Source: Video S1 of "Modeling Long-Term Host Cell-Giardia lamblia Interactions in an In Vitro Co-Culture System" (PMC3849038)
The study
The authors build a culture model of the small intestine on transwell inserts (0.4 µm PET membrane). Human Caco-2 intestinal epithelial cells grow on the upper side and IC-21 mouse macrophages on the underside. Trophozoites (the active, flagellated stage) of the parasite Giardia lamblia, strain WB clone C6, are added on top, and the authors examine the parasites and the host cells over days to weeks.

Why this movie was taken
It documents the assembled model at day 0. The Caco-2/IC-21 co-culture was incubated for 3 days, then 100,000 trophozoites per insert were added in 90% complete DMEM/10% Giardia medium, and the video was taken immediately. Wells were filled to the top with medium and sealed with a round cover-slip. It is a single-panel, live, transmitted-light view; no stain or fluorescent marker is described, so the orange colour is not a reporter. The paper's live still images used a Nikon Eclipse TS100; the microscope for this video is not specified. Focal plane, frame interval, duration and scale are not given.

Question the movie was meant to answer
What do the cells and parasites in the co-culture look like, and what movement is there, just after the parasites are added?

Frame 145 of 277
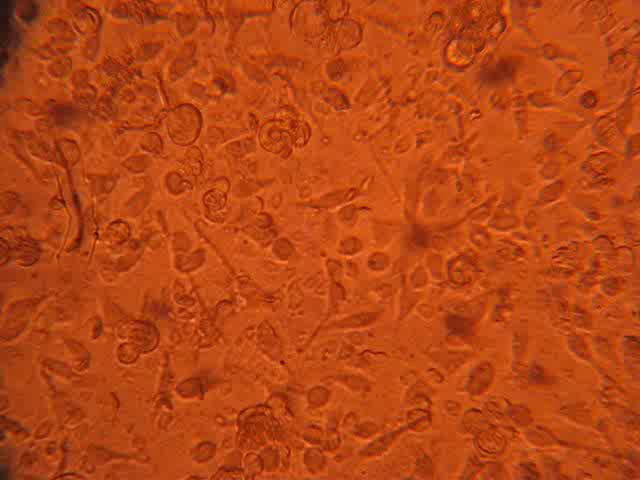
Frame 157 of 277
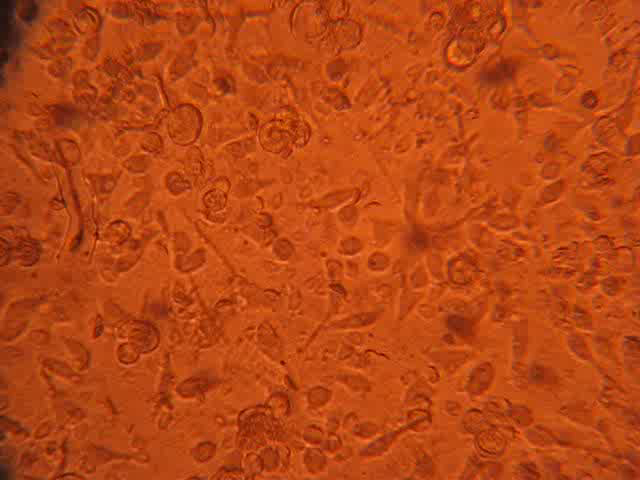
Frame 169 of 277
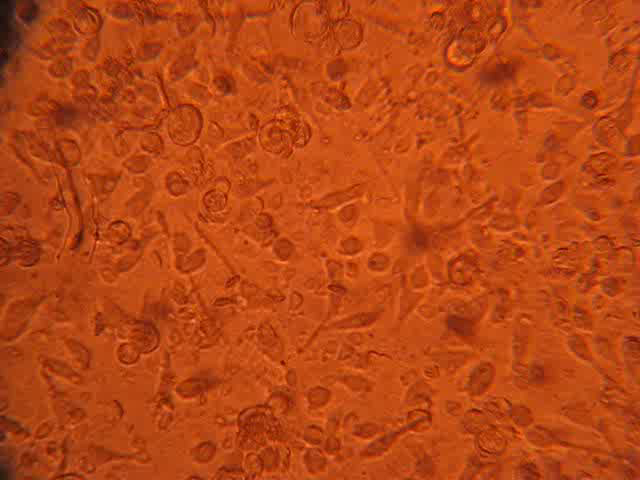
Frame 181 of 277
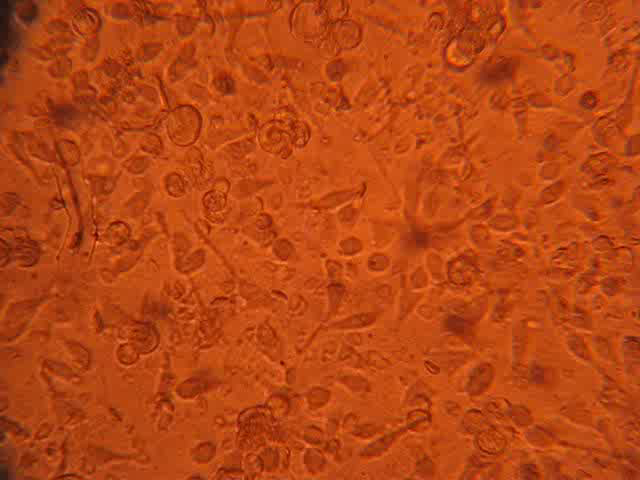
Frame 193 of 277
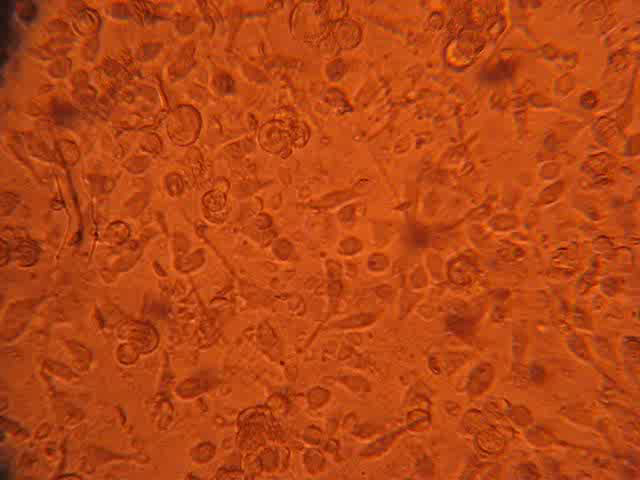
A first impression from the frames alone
New internal structure persists within the outline of a round host cell after a parasite reaches it. Seen: the cell is a plain dark disc early on. A knob or notch shows at its edge around frames 142-166, then crescents, a central spot or an inner ring remain inside its outline in most samples to frame 277. Notes 9-10 read the start as a parasite sliding across, but no exit is clearly shown, unlike the teardrop-shaped cell, where a body came out on the far side. One body did leave the nearby gap around the ringed cell, so this would be a second one. Inference: a parasite may be lingering on top, attached, or less likely taken into the cell; a slow change in the cell's own nucleus or vacuole is also possible. Overlap in projection cannot be separated from internalisation.

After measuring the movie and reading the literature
Giardia-sized body lingers over one round cell
Just after parasites are added, a Giardia-sized body moves onto one round cell and shifts about within its outline for at least 120 frames, poking past its edge on three sides, which fits a parasite lingering on the surface better than one inside the cell, although neither its depth nor its departure could be tested.

Giardia trophozoites swim over gut cells, grip with a ventral disc and let go. The first reader saw new structure persist inside a round cell and asked whether a parasite had stayed on it or entered. What cannot be tested here comes first: there is no depth, no parasite label and no scale, and no free exit is seen. This is one event in one movie.

The change is real. In 11 of 11 key frames from 145 to 265, interior change (5.8-11.3) exceeds the highest of eight comparison cells (3.1-5.7); earlier it was 2.6-3.8. It stays above its own baseline maximum in all 133 frames from 145 to 277. Neighbour drift is at most 0.1 px, and a known brief passage over another cell is detected and recovers within about 20 frames. Among 12 hand-picked cells, 2 stayed changed this long; the other is unexplained.

A moving body is beside the cell from about frame 70-80. Two outlines are there at 119-128, and one leaves. A residual then lies at the right rim, the bottom, the right again, the bottom and the left. It crosses the resting outline on three of four sides. That speaks against a parasite settled inside the cell, though it cannot tell above from below.

Whether it persists to the end is unsettled. After re-registration the last frame is 4.9, equal to the highest comparison cell. Without it, 5.6 remains above the 4.4 baseline maximum, and a small disc gives 5.9.

I infer a lingering trophozoite at about 75%. Blebbing of the cell is the main rival (15%): lobes appear on three sides, and the bottom outline nearly vanishes at frame 181. That test did not decide, because a body passing another cell also weakens its outline. Successive visitors (6%) and uptake (3%) remain; macrophages are drawn below the insert, but this cell's type was not tested.

The source paper reports attachment; its text passages, Figures 1, 9, 10 and S3-S7 do not show this event. The nearest paper, PMC8805028, shows Giardia circling locally and attaching intermittently on human epithelium. Only a long stay over one round cell would be left as new, and one event without time or length scale adds little.

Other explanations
1. Blebbing or shape change of the cell itself, about 15%. For: lobes on three sides, outline loss at 181, no exit track. Against: a moving body beside the rim tens of frames earlier, bars across the middle, near-normal outline at 277.
2. Several trophozoites visiting in turn, about 6%. For: two outlines at 119-128 and other bodies nearby. Against: signal is unbroken in 133 of 133 frames, but that does not identify an individual.
3. Parasite taken into the cell, about 3%. For: long stay in the outline and slightly raised signal at 277; the authors say macrophages can phagocytose trophozoites. Against: signal crosses the outline on three sides; macrophages are drawn under the insert (Figure 1). The cell type of this disc was not tested.
4. Drift, focus or compression, about 1%. Neighbour drift is at most 0.1 px and 11 of 11 key frames 145-265 exceed the comparison maximum. Compression limits fine shapes between key frames. Two comparison cells themselves rise to 7.4-9.3 near frames 256-259.

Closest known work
Nearest: PMC8805028 (opened by keyword), live DIC of Giardia on human enteroid monolayers. Same: local circling, revisiting and intermittent transient attachment to host cells. Differs: measured speeds, high resolution, intact epithelium. Left as new: only a long stay over one round cell, seen once.
PMC3150270 (opened by keyword): staged, reversible skimming, attachment and detachment by TIRF, on a microscope surface and not a host cell.
PMC4607969 (opened by keyword): isolate HGINV invaded gerbil tissue; WB, the strain used here, was on the brush border. Tissue sections, not live contact.
PMC3849038 (source): attachment and macrophage phagocytosis mentioned, not this event.
Searches on macrophage uptake and internalisation listed no live record of entry among titles and openings; those other papers were not opened.

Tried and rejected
Edge-continuity test to separate overlap from deformation: not decisive, since the outline weakens both in the target (181) and under a known passer (94). Claim that the cell is back to normal at 277: narrowed, because it holds in the re-registered measure but not in two fixed-position measures. Field-wide search for lasting changes: dozens of sites, many textured, so no lingering rate. Rotation rate: not claimed, because fitted angles include rim signal. A left-hand body at 262-277 as the exit: rejected, since it is present while the wedge is still on the cell. Seconds and micrometres: not given, interval and scale unknown. One script failed and was rerun; a guessed supplement name was not available.

